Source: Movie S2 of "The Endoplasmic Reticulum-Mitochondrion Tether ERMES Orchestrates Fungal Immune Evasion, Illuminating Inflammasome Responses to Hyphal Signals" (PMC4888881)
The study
The authors infect mouse macrophages with the pathogenic yeast Candida albicans, follow them by live-cell imaging, and test the role of ERMES, a fungal complex that tethers the endoplasmic reticulum to mitochondria. Mmm1 is its ER-anchored subunit.

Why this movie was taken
It shows primary bone marrow-derived macrophages infected with the conditional mmm1 mutant (one allele deleted, the other under the MET3 promoter, switched off by methionine and cysteine in the medium). Movie S1 is the matching complemented control. About 6 Candida cells were added per macrophage; non-phagocytosed fungi were washed off after 1 h, before imaging. Grey is transmitted light, showing macrophages and fungus. Red is probably a membrane-impermeant DNA dye marking dead macrophages; the paper names DRAQ7 for its related reporter-cell assay, but the dye is not named for this movie. Single panel; printed clock from 0.00 to 24.00, taken as hours; 97 frames, so about 15 min apart. No scale bar.

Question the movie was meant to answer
What happens to the macrophages and to the mutant fungus over the recording, including whether, when and how many macrophages die, and how the fungus grows?

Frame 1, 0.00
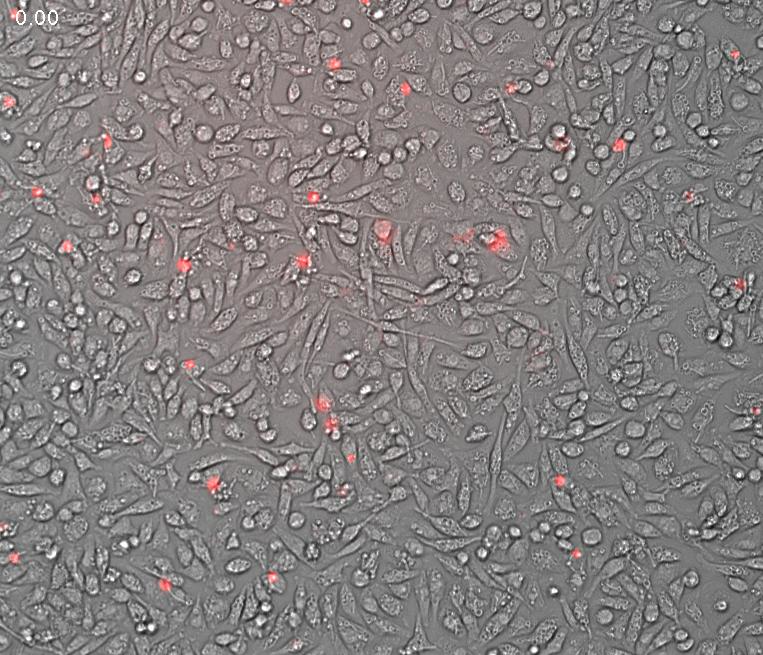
Primary mouse macrophages form a crowded, adherent layer here and have been given about six Candida albicans cells each, with an hour to engulf them. In earlier work with wild-type Candida, engulfed yeast switch to hyphae inside the phagosome. Macrophages then die in two phases, first by inflammasome-driven pyroptosis, later as hyphae grow and the fungus competes for glucose. This fungus has its only MMM1 copy shut off by methionine and cysteine. As Mmm1 is depleted, ER-mitochondria tethering should fail, which in yeasts disturbs mitochondrial shape and lipid supply. The test is whether such a fungus can still grow, filament and kill its host.

At the start the macrophage population is largely intact. Most cells are spread, spindle-shaped or oval with granular, vacuole-filled cytoplasm, while others are rounded and may be less attached or loaded with fungus. Roughly thirty bright dye-positive spots lie among many hundreds of cells, so only a few percent have leaky membranes; these deaths could reflect handling or the first hour of infection. Small refractile bodies, single or clustered on or in macrophages, are probably yeast. I see no clear hyphal network; the few long, thin strands could be macrophage processes.

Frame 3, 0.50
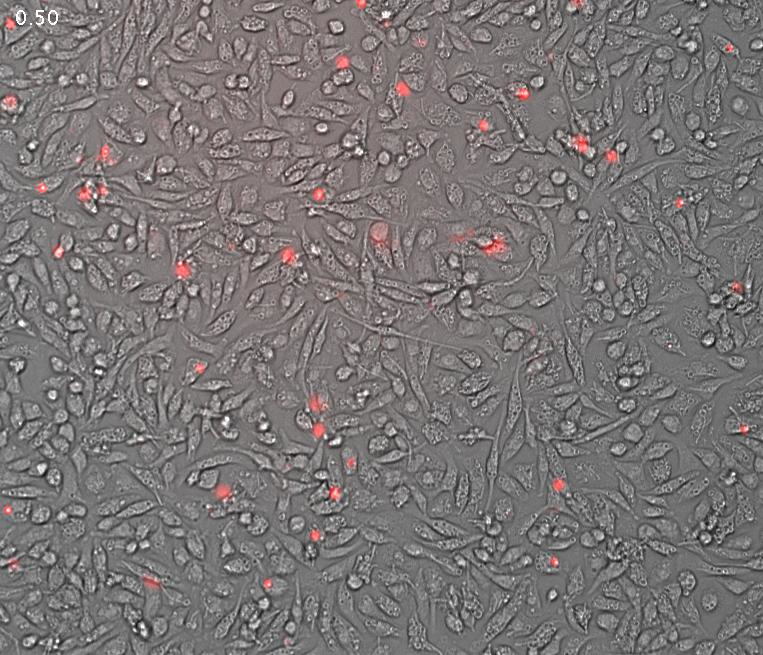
The macrophages are mostly settling back onto the substrate and crawling rather than dying. Many cells that were round at the start, including groups amid the spindle-shaped cells, have flattened and show their vacuolated cytoplasm, and neighbours have changed shape and position within half an hour. This favours the "less attached" reading of those round cells: they were probably recovering from washing, with membranes and actin machinery intact.

Death has risen only a little. About five macrophages or remnants have newly become dye-positive or brightened, taking the total from the low thirties into the upper thirties, and most spots are the corpses already present. Several corpses shift beside living cells; one, first at the tip of an elongated macrophage, now appears within or on its broadened body, so it is probably being dragged or engulfed.

Refractile yeast-like bodies remain clustered on or in macrophages, with no definite hyphae. That cannot yet be blamed on Mmm1 loss, since filaments may still be too short to resolve here.

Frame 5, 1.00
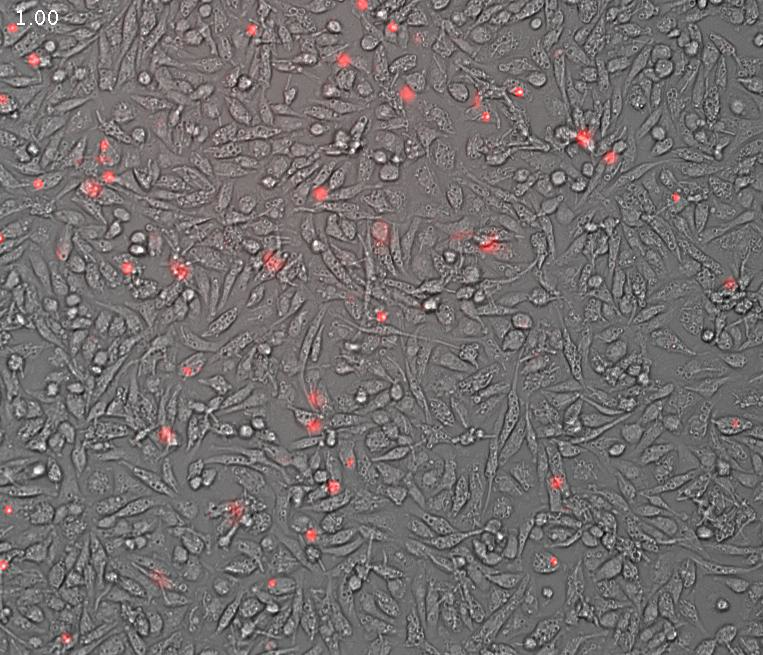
A slow trickle of macrophage death has begun, while the rest of the layer stays alive and motile. Roughly half a dozen macrophages have newly become dye-positive, scattered rather than spreading from one focus, bringing the total, faint remnants included, to the mid-forties among many hundreds. One at the edge of a spindle-cell group stained faintly first and strongly fifteen minutes later, consistent with dye reaching its DNA as the membrane failed. Pyroptosis of fungus-loaded cells could explain this, but so could delayed handling damage; the dye cannot separate them.

Survivors keep spreading and crawling, and some appear to be handling the dead. Two compact corpses have become diffuse or broken up among clustered neighbours, probably through engulfment, though corpse decay or a focus shift could contribute.

Short straight projections now stand out around some clusters. They may be early germ tubes or macrophage processes, so filamentation remains unproven. Residual Mmm1 could still support early growth.

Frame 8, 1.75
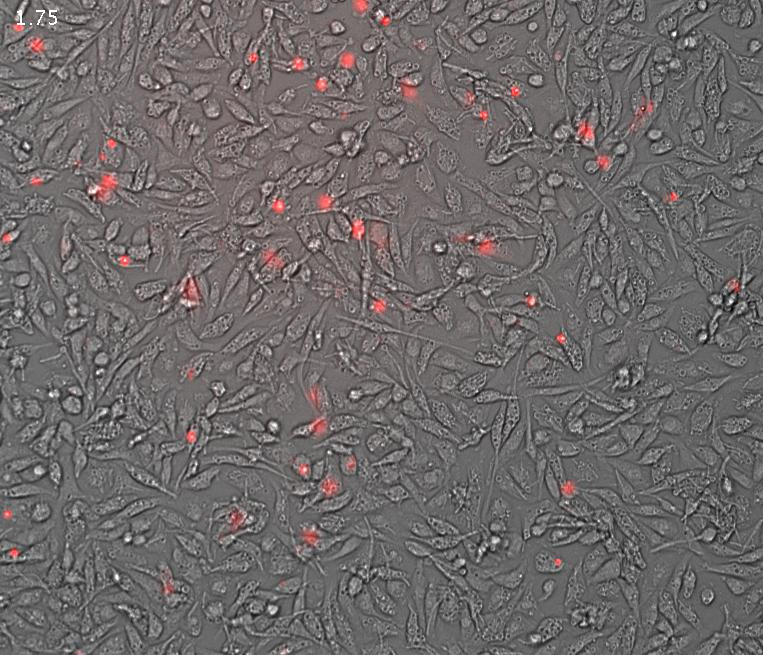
Candida filamentation now looks likely, although host death is still slow. Several clusters bear stiff, straight projections, and near one group of corpses, sharp parallel spikes appear beside macrophages by 1.25 and persist. They look straighter than the tapering macrophage processes and fit short hyphae, though I cannot trace one from a yeast cell. If they are hyphae, the MMM1-repressed fungus can still filament early, perhaps because shut-off cells retain some Mmm1 or because early filamentation needs little of it.

About eight macrophages or remnants become newly dye-positive, singly and scattered, over these 45 minutes. Some older signals fade or disperse, so the total rises only slightly, to the upper forties. One compact corpse spreads by 1.25 and becomes a straight-edged wedge by 1.75, probably deformed by neighbouring macrophages or by hyphae. The surviving layer keeps crawling, and fewer cells are round.

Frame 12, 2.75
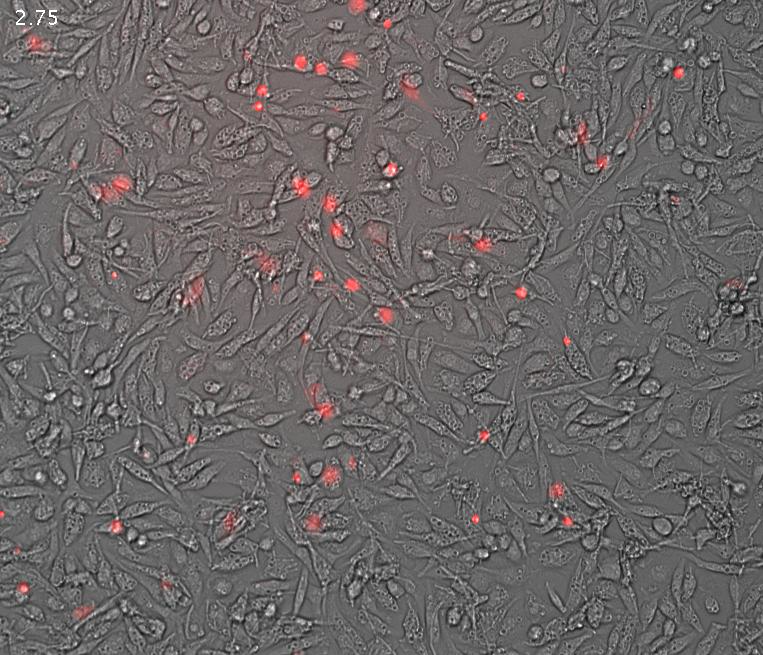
Macrophage death continues as a trickle rather than a wave, while survivors crawl among the dead and appear to clear some of them. About ten macrophages or remnants become newly dye-positive over this hour, mostly as scattered, compact signals. Because others fade, the total reaches only about fifty, still a small fraction of the layer. This could be limited pyroptosis among the most heavily loaded cells, but the dye cannot show the mechanism.

One corpse beside a vacuolated macrophage shrinks to a dim speck by 2.50, fitting engulfment and digestion. Another changes outline as it moves against a living cell and ends up overlapping its body, so it is probably being taken up.

Candida hyphae are now the better reading of the stiff rods. One that emerges beneath a dye-positive corpse lengthens from about two widths of a rounded macrophage to roughly twice that during this hour, and rods at other clusters persist or lengthen, as tip growth predicts. Straightness alone is still weak evidence: a longer straight strand near other corpses bends or disappears by 2.25, so some strands may be macrophage processes. No extensive hyphal network is visible, but the MMM1-repressed fungus is probably already elongating.

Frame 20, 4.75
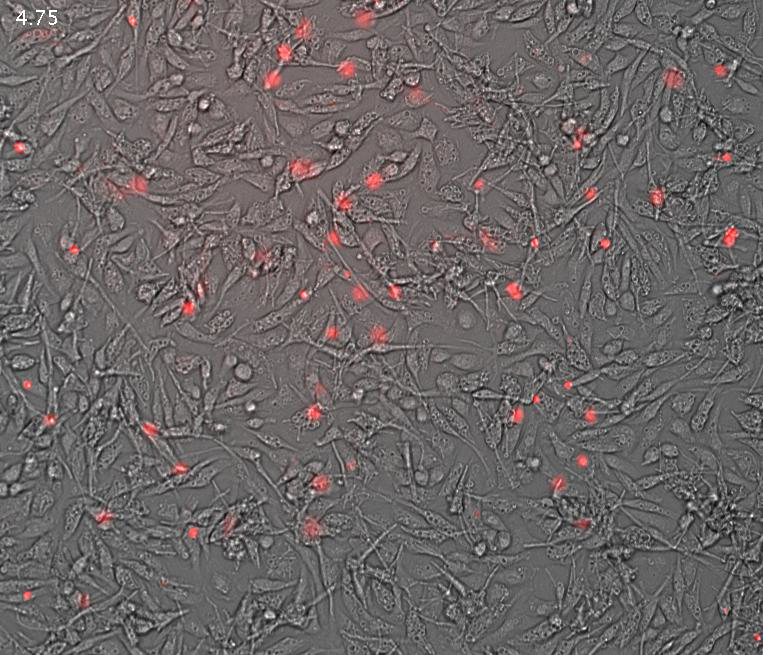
Candida is now clearly filamenting among the living macrophages. Stiff, unbranched-looking rods extend from several clusters from about 3.50 onward. By 4.75 they radiate well past neighbouring cell bodies, including around one persistent dye-positive corpse. Their number, straightness and progressive extension make hyphae a much better fit than macrophage processes, which strengthens the tentative early call. MMM1 repression therefore has not blocked filamentation so far. Mmm1 made before shut-off may still be supporting membrane and mitochondrial function, or this stage may tolerate its loss.

Macrophage death has continued, adding roughly twenty dye-positive cells or remnants in two hours. Some are scattered and some lie near hyphae, and the visible total is about sixty. That is slightly faster than before but still no wave: many vacuolated macrophages touching the rods exclude the dye, so hyphal contact alone does not promptly kill them. Pyroptosis and mechanical damage both remain possible. One small dye-positive remnant beside a macrophage fades almost completely, probably by degradation or clearance.

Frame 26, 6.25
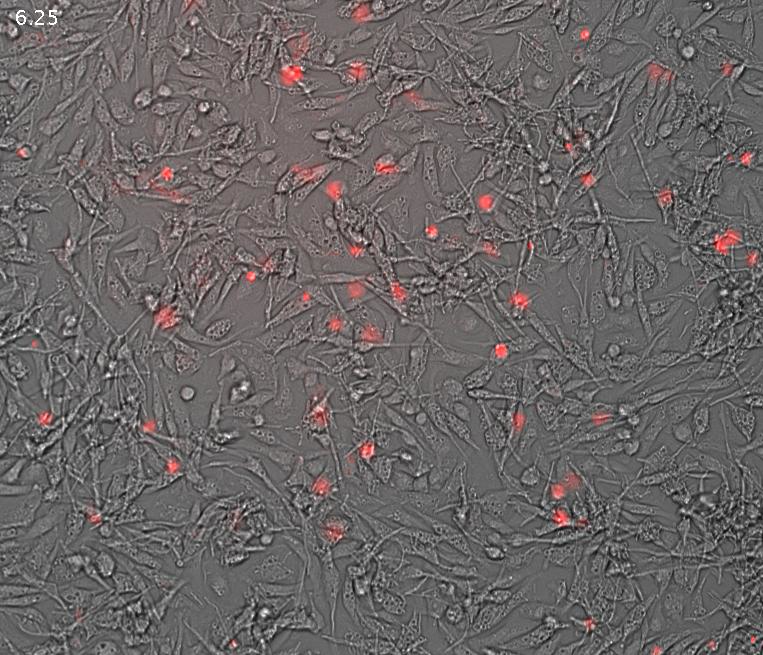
Candida is now building a network: hyphae lengthen steadily, and the separate rod-bearing clusters of 4.75 become dense meshes that overrun neighbouring macrophages, most clearly above and to one side of the central cluster and along both margins of the field. Sustained tip growth needs a constant supply of membrane and wall material, so the MMM1-repressed fungus can still provide it. Residual Mmm1 or other lipid-transfer routes could explain this; whether growth is slower than normal needs the control.

Macrophage death keeps its slow pace. About ten cells newly become dye-positive, some beside hyphae and others away from them, but several small older signals vanish and the total holds at about fifty to sixty. Cumulative death therefore exceeds what is visible. Probably survivors are still clearing remnants, though DNA decay would look similar. Many vacuolated macrophages within or beside the meshes still exclude the dye, so fungal expansion is running ahead of host lysis. One corpse in the central tangle shifts as rods extend around it, perhaps pushed by them.

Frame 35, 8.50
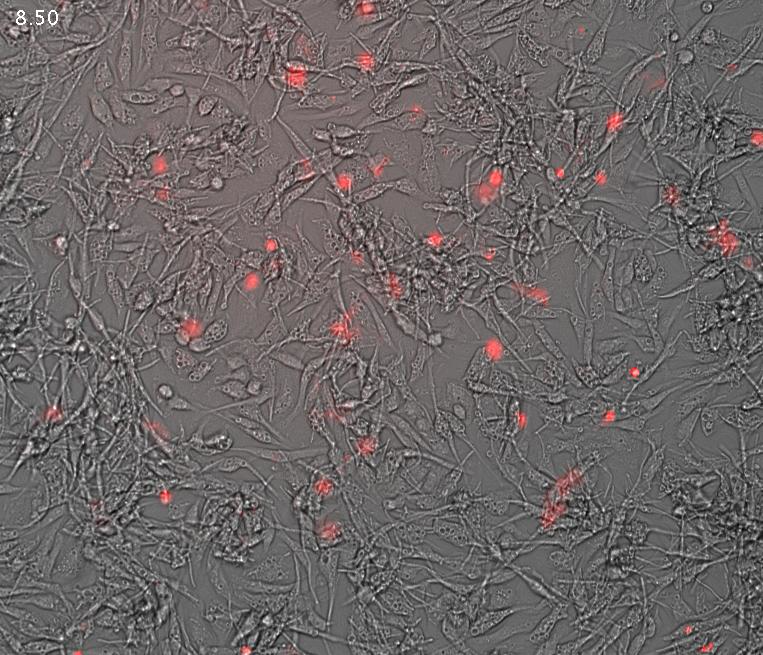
The fungus keeps expanding faster than it kills. Over these 2.25 hours, the hyphal meshes thicken and merge: the central tangle fills in between its rods and extends around a dye-positive corpse, while new hyphae from the upper mesh and both margins cross formerly open ground. MMM1-repressed Candida therefore still sustains polarized growth about eight hours into imaging, with no obvious arrest, although a modest slowing would be missed without the control.

Macrophage death remains a trickle. A few cells newly take up dye, including a compact one beside the upper mesh by 7.50, but older signals fade and the visible total holds at about 45 to 50. Many vacuolated macrophages among the hyphae still exclude it. One is stretched along a hyphal bundle below the central tangle, perhaps attempting engulfment.

Corpses are also being remodelled: one becomes diffuse by 7.00, another smears into an elongated streak, and two neighbours become a continuous, fragmented band. Handling by survivors, hyphal pushing or nuclear decay could each contribute.

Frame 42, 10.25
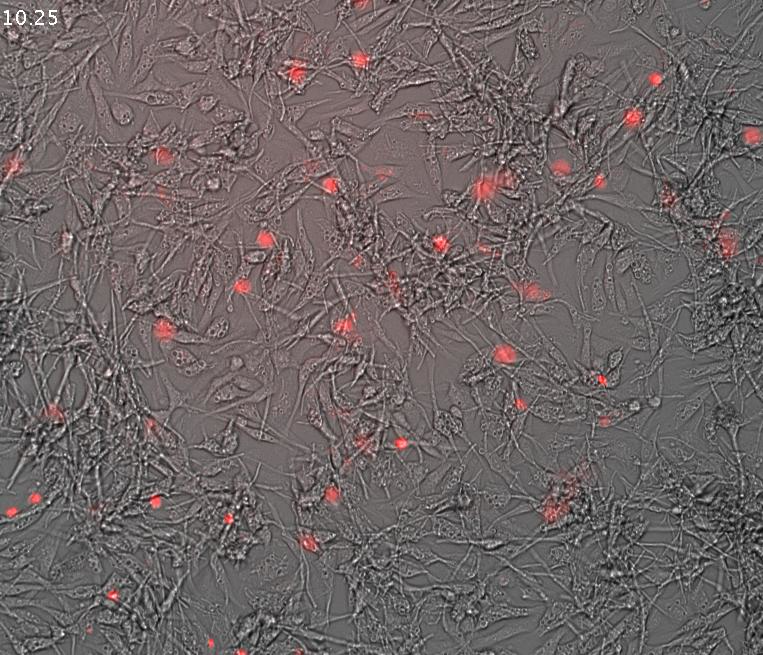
The MMM1-repressed fungus keeps extending hyphae, and macrophages continue to die singly. About eight cells newly take up dye, scattered from the left margin to the upper right, some in or beside hyphal meshes. Three are below the left-hand mesh or in the neighbouring cluster by 9.50. Older remnants fade, so the visible total stays near 45, with no wave yet. Both membrane damage by hyphae and delayed pyroptosis remain possible.

The macrophage stretched along the bundle below the central tangle shortens and ruffles by 9.00. It has left that position by 9.50 without visible dye uptake there, exposing a fan of hyphae. It probably retracted into the tangle, so any engulfment attempt evidently failed to contain the bundle.

Above the tangle, paired dye signals merge into an elongated patch, then become a diffuse, streaked one by 9.50; a compact neighbour also broadens. Chromatin is probably loosening and spreading among hyphae, though corpses lifted out of focus would look similar. Many vacuolated macrophages still exclude dye.

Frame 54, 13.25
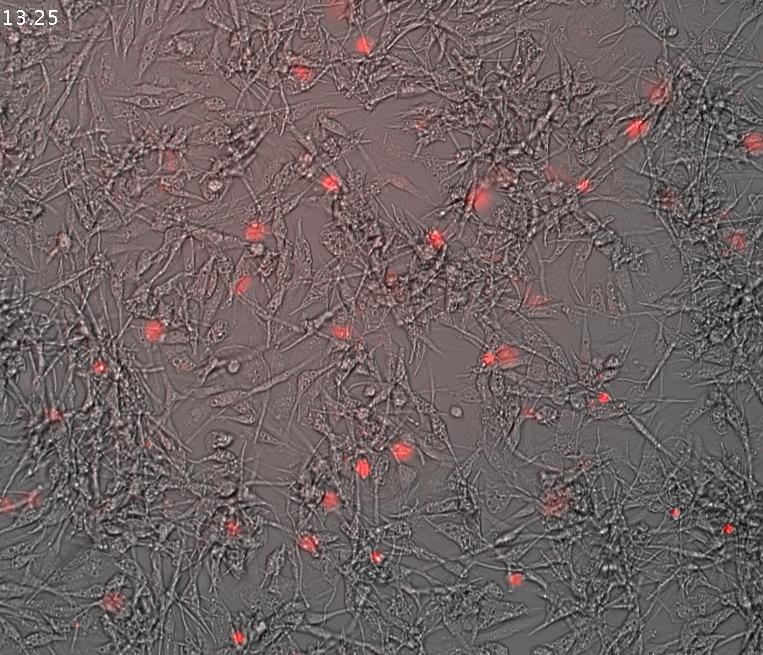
Candida's spread now seems to be slowing while macrophages keep dying one by one. Meshes have thickened in places, but the hyphal fan below the central tangle reaches little farther than three hours ago, and nearby open lanes remain unfilled. Gradual Mmm1 depletion could be limiting mitochondrial function and membrane supply. Falling glucose, crowding or restraint by macrophages fit too, as would hyphae growing upward out of focus, and only the control can separate a mutant defect.

About seven macrophages newly take up dye at scattered sites, including one in a cluster near the central tangle by 11.25. Its compact signal then moves against an older, diffuse corpse by 12.25, probably carried by living neighbours or pushed by hyphae. Older signals broaden or fade, so the visible total falls to about 40. Many vacuolated macrophages still crawl and exclude dye among hyphae, so there is still no synchronous lysis, even where the cells and fungus are intermingled.

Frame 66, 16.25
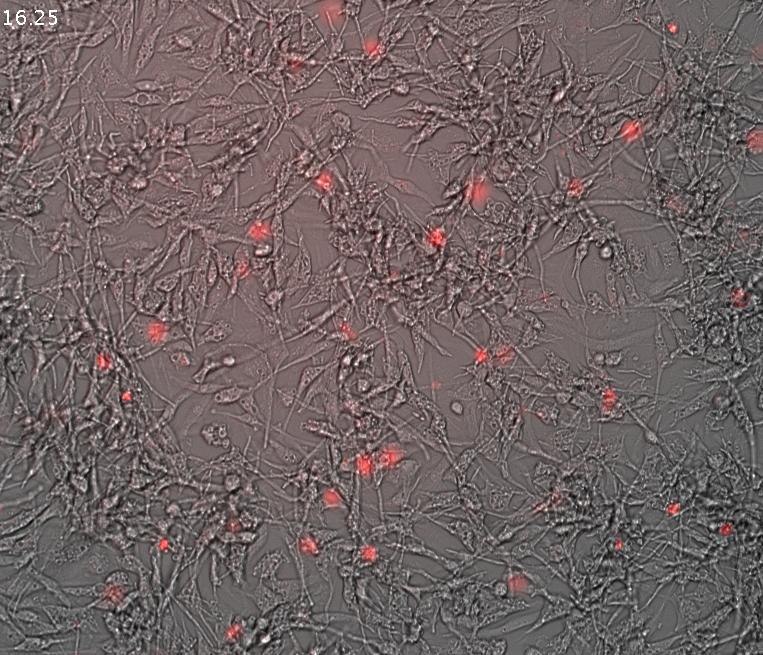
Candida's outward growth has nearly stalled over these three hours, while macrophages still die only singly. The central mesh and the fan below it advance little, and open lanes persist. This strengthens the case for slowing since 13.25, although depletion of Mmm1, falling nutrients and crowding remain unresolved causes, and upward growth would be missed.

About five macrophages newly take up dye. One beside the right-hand mesh is visible by 14.25, others in the left and lower-right meshes by 15.75, and two more at separate sites by 16.25. Older corpses disperse faster than new ones appear: the left-margin band fades, a compact one in the lower-right mesh turns diffuse by 14.25, and the total drops to about 35. The falling count is therefore not recovery.

Below the central tangle, several macrophages become round and refractile by 14.75 without dye. They have probably lost adhesion under stress, but their membranes remain intact. Many vacuolated neighbours still spread among the hyphae, so survival remains widespread.

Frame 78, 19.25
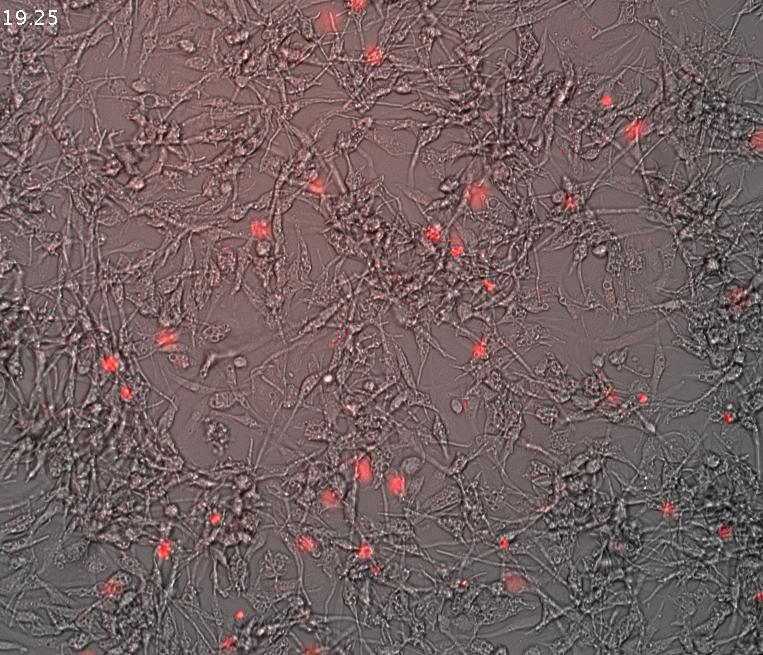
Macrophage death has picked up modestly, but it remains asynchronous. About a dozen macrophages or remnants newly take up dye, against about five in the previous three hours. One lies beside the older corpse in the central mesh by 17.75, and others appear in the lower-left mesh and near the upper right by 18.75. Several more, mostly small and compact, appear by 19.25. Older remnants fade, yet the visible total rises to about 40, so loss now slightly outpaces disappearance. Late nutrient stress or accumulated hyphal damage could explain this, but so could chance.

Of the rounded macrophages below the central tangle, only one or two remain strikingly refractile, with no dye uptake there. Some probably respread or moved, so rounding was not an immediate prelude to lysis. Nearby, a vacuolated macrophage in open ground becomes lumpier but still excludes dye, so it is probably stressed with its membrane intact.

Most hyphae advance little and open lanes persist, so spread stays slow, but it has not stopped. One hypha beside the lumpy macrophage advances by more than a rounded macrophage's width between 16.75 and 17.50 and reaches the mesh below by about 18.00, by tip growth, sliding or both. Two adjoining corpses separate by 17.25, probably pulled by living cells or pushed by hyphae.

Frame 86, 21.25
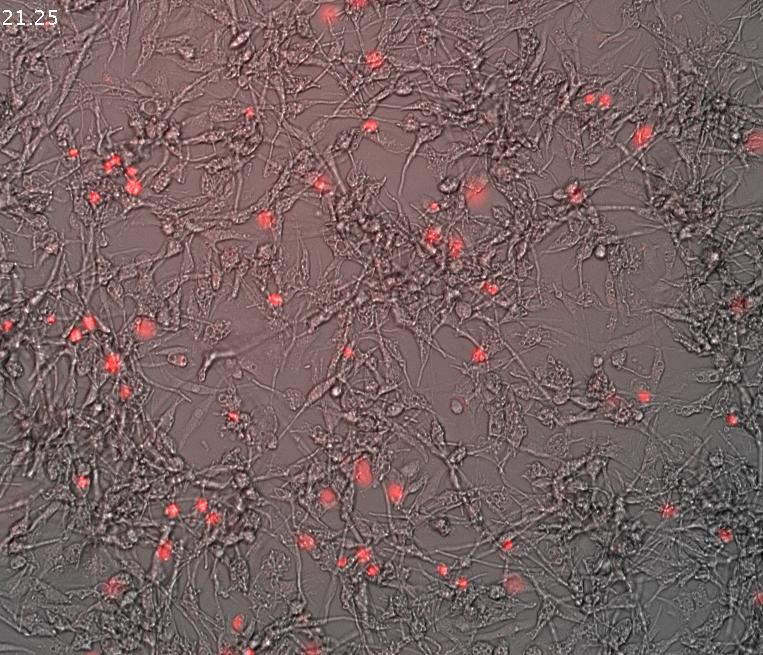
Macrophage death has clearly accelerated and now comes in local clusters. More than twenty macrophages newly take up dye in two hours, against about a dozen in the previous three, and the visible total climbs to nearly sixty. This makes chance a poor explanation for the earlier rise. In the upper-left mesh, one signal is faint at 19.50, two are strong by 20.00, and five or six are present by 21.00. Others appear along the left and lower-left meshes, suggesting neighbours share a local stress.

Hyphae advance little meanwhile, so new piercing fits less well than glucose depletion or accumulated damage. In earlier work with wild-type Candida, competition for glucose drove late macrophage death, but nutrients are not measured here. Delayed pyroptosis remains possible.

The lumpy macrophage in open ground probably collapsed: dye appears in its remains by about 21.00, so its deterioration preceded membrane failure by hours. Most vacuolated survivors still exclude dye.

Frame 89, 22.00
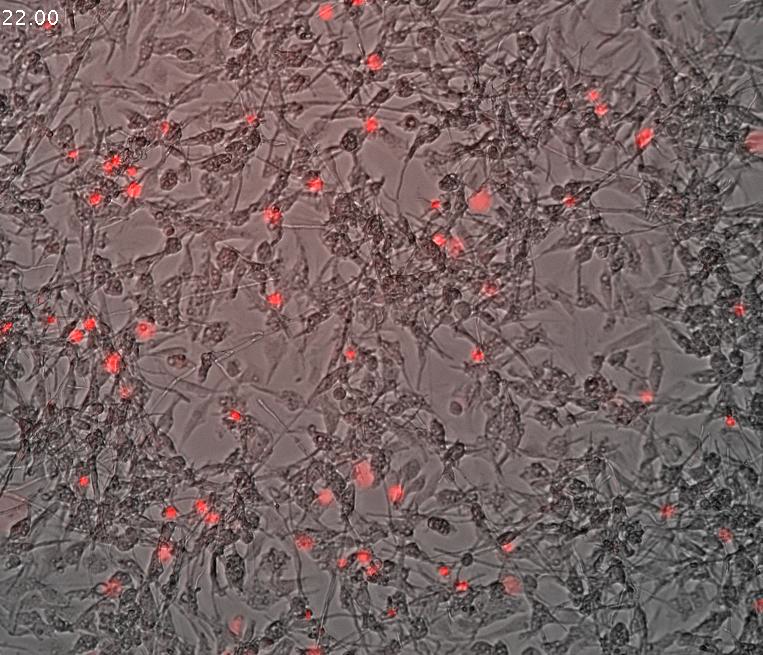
Macrophage death continues, but more slowly than in the preceding burst: about four macrophages or remnants newly take up dye in 45 minutes. One lies in the upper-left mesh and another near the lower edge by 21.75. The visible total stays near sixty, so the burst has eased, at least briefly, without becoming a synchronous collapse. Probably the most stressed neighbours died first while others still maintain their membranes.

At 22.00 the whole layer darkens and looks rounder in a single step, which fits a focus change rather than mass rounding or death, since dye-positive cells barely increase.

The new plane reveals sharp, straight rods, probably hyphae, crossing open ground left of and below the central mesh. They were inconspicuous fifteen minutes earlier, so my earlier "stall" may partly reflect hyphae lying out of focus.

Two adjoining corpses near the upper right press together by 21.75, then shift relative to each other, probably moved by living macrophages or by hyphae.

